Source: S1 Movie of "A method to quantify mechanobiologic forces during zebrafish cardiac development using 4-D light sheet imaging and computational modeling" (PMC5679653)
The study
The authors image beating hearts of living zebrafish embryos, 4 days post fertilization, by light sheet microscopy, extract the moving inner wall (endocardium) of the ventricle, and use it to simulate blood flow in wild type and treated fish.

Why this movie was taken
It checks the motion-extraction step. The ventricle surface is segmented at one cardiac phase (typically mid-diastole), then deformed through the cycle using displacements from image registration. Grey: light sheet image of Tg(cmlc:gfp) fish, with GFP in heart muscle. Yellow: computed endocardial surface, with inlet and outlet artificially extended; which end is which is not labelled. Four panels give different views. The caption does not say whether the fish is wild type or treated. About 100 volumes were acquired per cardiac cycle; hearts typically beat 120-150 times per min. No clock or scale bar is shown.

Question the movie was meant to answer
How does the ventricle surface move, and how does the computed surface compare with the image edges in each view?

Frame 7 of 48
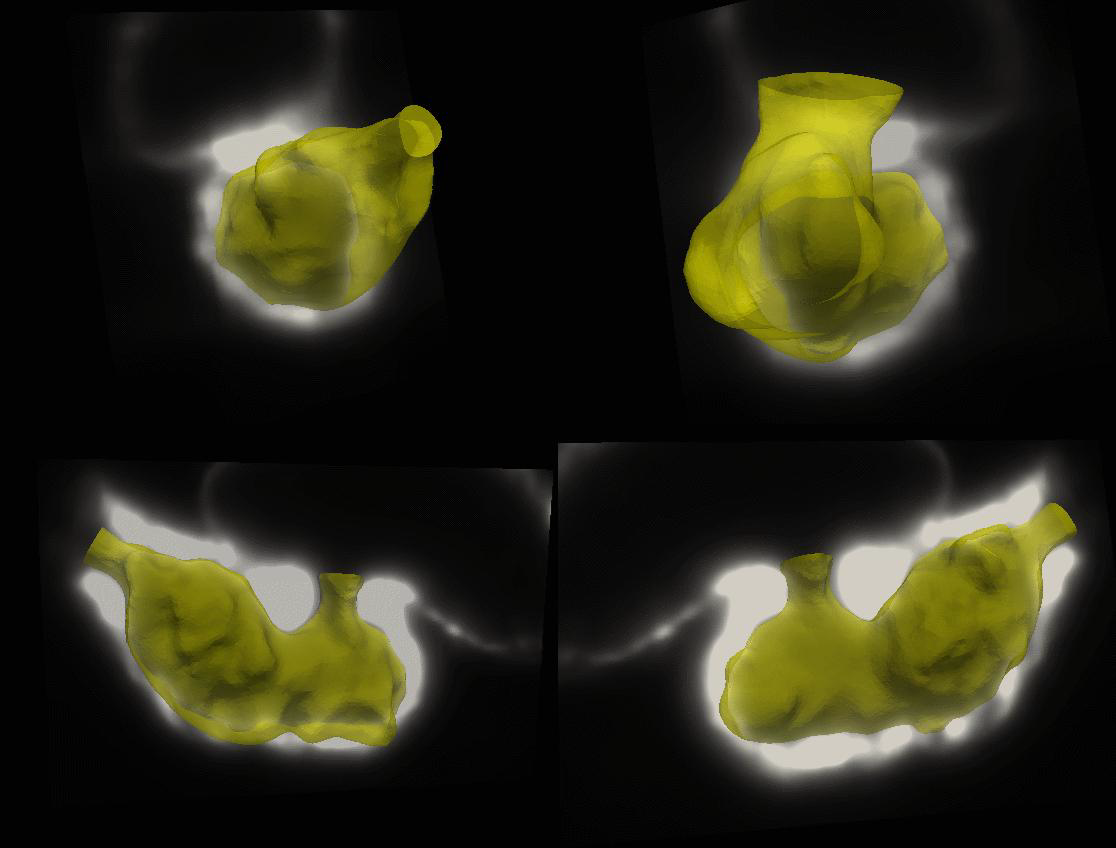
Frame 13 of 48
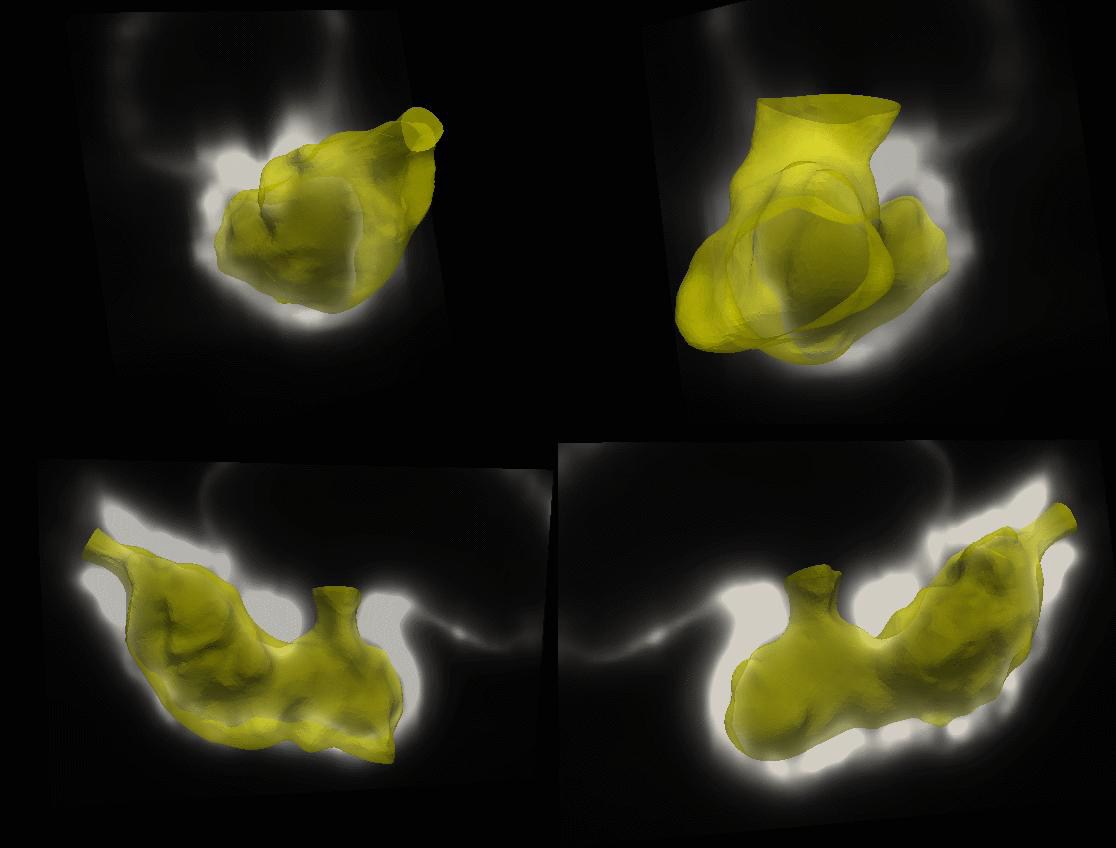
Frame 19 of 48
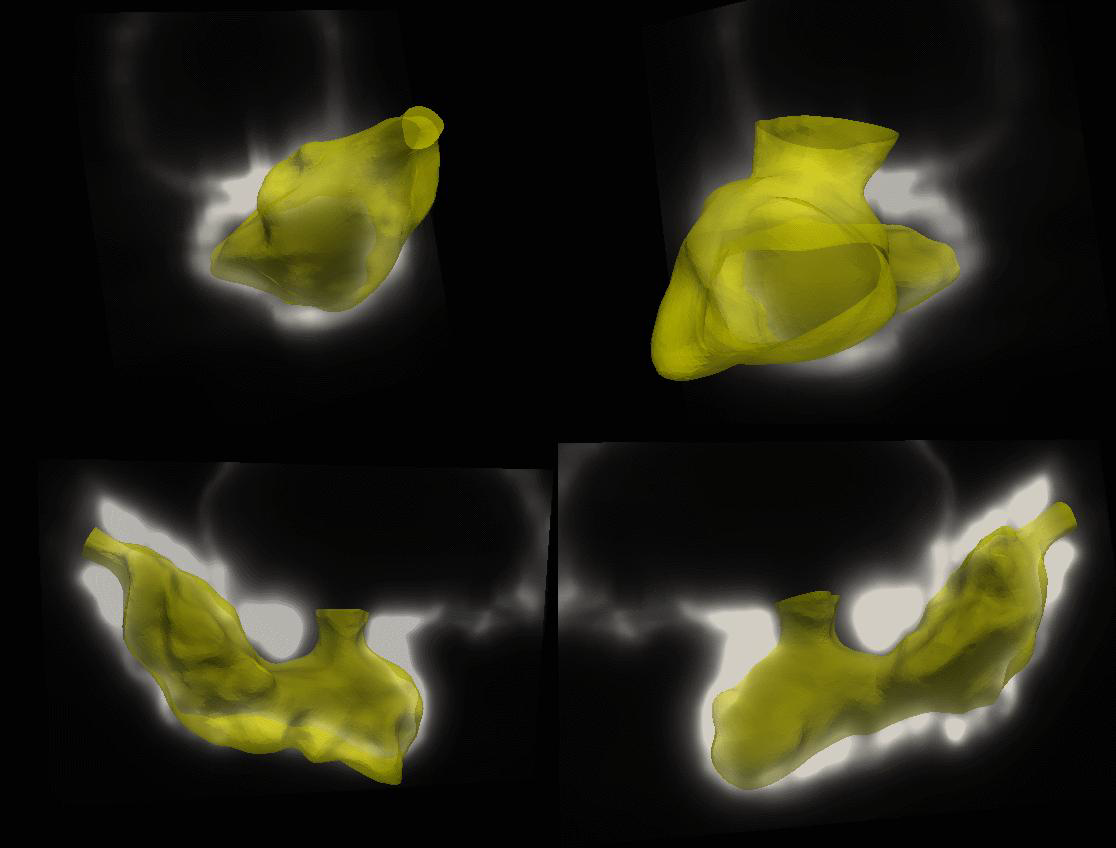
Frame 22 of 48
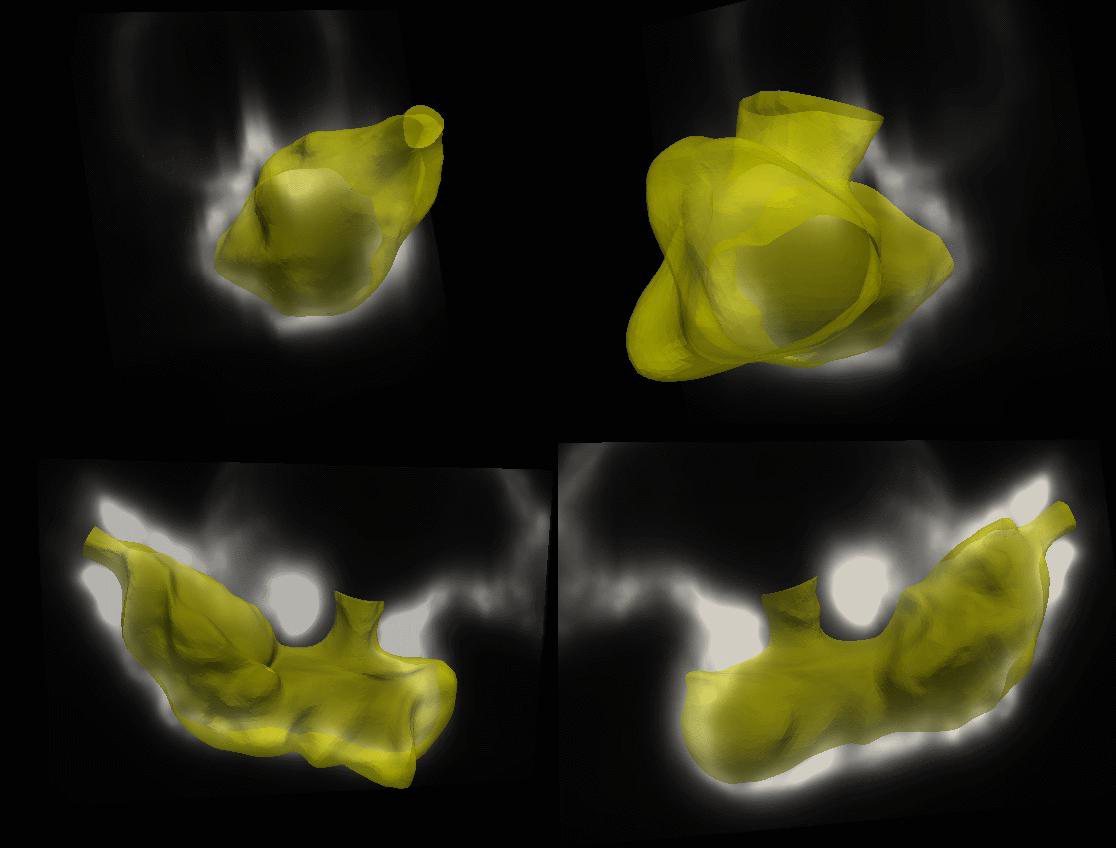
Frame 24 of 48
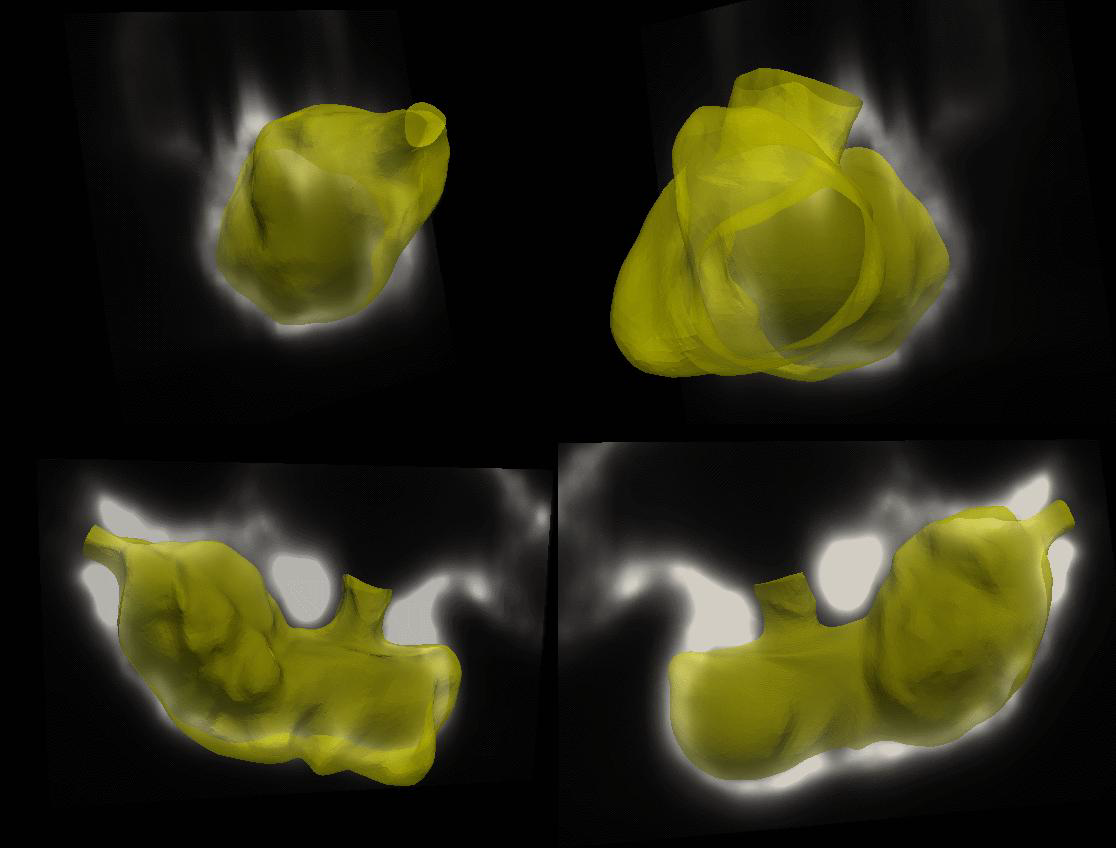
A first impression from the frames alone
Part of the ventricle bulges outward while the rest of the chamber is still contracting. Frames: the side lobe in the upper right view is most retracted at about frames 5-7. It then moves outward and downward, well before the whole lumen reaches its minimum near frame 17. Over the same interval in the lower right view, the floor of the rounded end pushes outward while the middle of the lumen narrows and the outlet-side half stays slim. The thin GFP-positive rim below appears to move out a little too, so this is not purely a mesh change. Inference: this region may relax or be stretched early, receiving blood squeezed from the narrowing middle. Equally, the chamber may twist, or the lobe and the rounded-end bulge may be different regions. Early regional lengthening would make the chamber's contraction asynchronous and would alter the flow simulation locally.

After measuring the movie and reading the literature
Heart chamber end shifts down, barely swells
In one fish and one reconstructed heartbeat, the part of the ventricle beside its inlet does move outward late in the squeeze, but the inlet moves down with it and the chamber flattens and widens, so the movie does not show that this region relaxes or fills early.

What could not be tested comes first: one fish and one cycle, no other movie, no true three-dimensional strain and no electrical or calcium signal. Cause is therefore inference.

The outward motion is real. The side lobe is most retracted at frame 6 and moves out and down to frame 19, past the smallest silhouettes at frames 17-18. The muscle's GFP edge below the rounded end moves outward in three of three columns, by 9 to 35 pixels, and inward in two of two under the middle. The outlet is still, so this is not drift.

The side views also show the inlet falling: 30 pixels against 40 for the floor in one, 33 against 34 in the other. GFP muscle beside the inlet falls in three of three columns. End-on, the chamber widens from 263 to 299 pixels and gets shorter. Much of the apparent bulge is thus the inlet end being carried down while the chamber flattens.

Tracked surface texture at the lower inlet end lengthens 10-12% in one direction and shortens in the other; projected area changes by 1-2% in one view and falls 11% in the opposite view. The same tracker detects filling and early contraction in both views, less strongly in the lower left.

Several measurements count against a pure shift. The far tip may gain 9% in area; the inlet-end silhouette grows 9% in lower left; the inlet neck widens; and inlet motion explains only 24-33% of lower-surface motion in lower left, because the inlet falls further than that surface. Sideways lobe motion is not shared with the inlet and lacks GFP confirmation. I therefore give displacement plus flattening about 65%, and early relaxation or passive stretch about 25%.

'Still contracting' is partly right. The volume proxy falls 18%, but that is only 12% of the cycle's range; the paper's wild-type curve is almost flat in the matching period (alignment inferred). The two disagree somewhat.

The paper shows the end-systolic shape (Fig 3c) but I found no discussion of this motion. Its map of oscillating shear peaks at this same rounded end (Fig 8a), so the wall motion there could matter for the simulation; that link is untested. The nearest opened study already describes rotational relaxation toward the atrium and large displacement at the atrioventricular canal. What remains new is small: separating transport from stretch in one 4-day heart.

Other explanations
Regional early relaxation or passive stretch of the inlet end (about 25% as main cause). For: GFP floor outward in 3 of 3 columns; 10-12% one-directional lengthening in 2 of 2 views; tip area up to x1.09; lower left inlet-end silhouette +9%; neck widening; published relaxation near the AV canal. Against: no consistent projected area gain in 2 views and the upper inlet end shrinks to x0.85-0.90.
Rigid rotation alone (about 5%). For: 4-degree tilt. Against: mid height falls 38%, chamber flattens and widens.
Registration or mesh artefact for the whole effect (about 5%). For: mesh comes from the same images by smooth B-spline fitting; the inlet neck is artificially extruded; mesh tip overlies or passes the GFP slice in lower left at f17-f21; upper right lobe has no visible GFP beside it. Against: GFP edges of floor and inlet muscle move the same way.
Drift or splice: excluded over f7-f19.

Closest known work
Nearest, opened: PMC8284633. Light-sheet/light-field imaging with deformable registration, 4 ventricular segments; contraction propagates from the apex and 'relaxation propagated in a rotational manner toward the atrium', relaxation prominent near the atrium, large displacement at apex and AV canal. Same: segmental, rotational motion with large AV-canal displacement. Differs: wall velocities, figures at 3 dpf; in passages read, no separation of shared displacement from stretch. What is left as new is only that separation and the late flattening, in one 4 dpf fish.
Opened: PMC13312083, cell-tracked area ratios, inflow-side inner curvature deforms less than outer curvature at 4-6 dpf; does not describe late-systolic outward motion in passages read.
Opened: PMC10283270, single-cell tracking in atrium, ventricle, AV canal; no bulge in passages read.
Not opened: PMC6538350 (not in collection). Abstract only: PMC5330030, AV-plane displacement as a normal part of human pumping.

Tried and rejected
Mesh-only artefact (GFP agrees in lower right). Drift or splice. Consistent area swelling of the inlet end (not found, but far tip x1.09 and lower left silhouette +9% count the other way). Rigid rotation alone. Local wall thickness from mesh-to-GFP gap: rejected because the mesh edge is a 3-D silhouette and GFP is one slice. Timing of regional minima: rejected, too dependent on the moving notch cut (lower right f18, lower left f2). A first sensitivity run of the tracker gave no output and was replaced by a check. That the upper right lobe is the lower left corner rests only on matching timing.

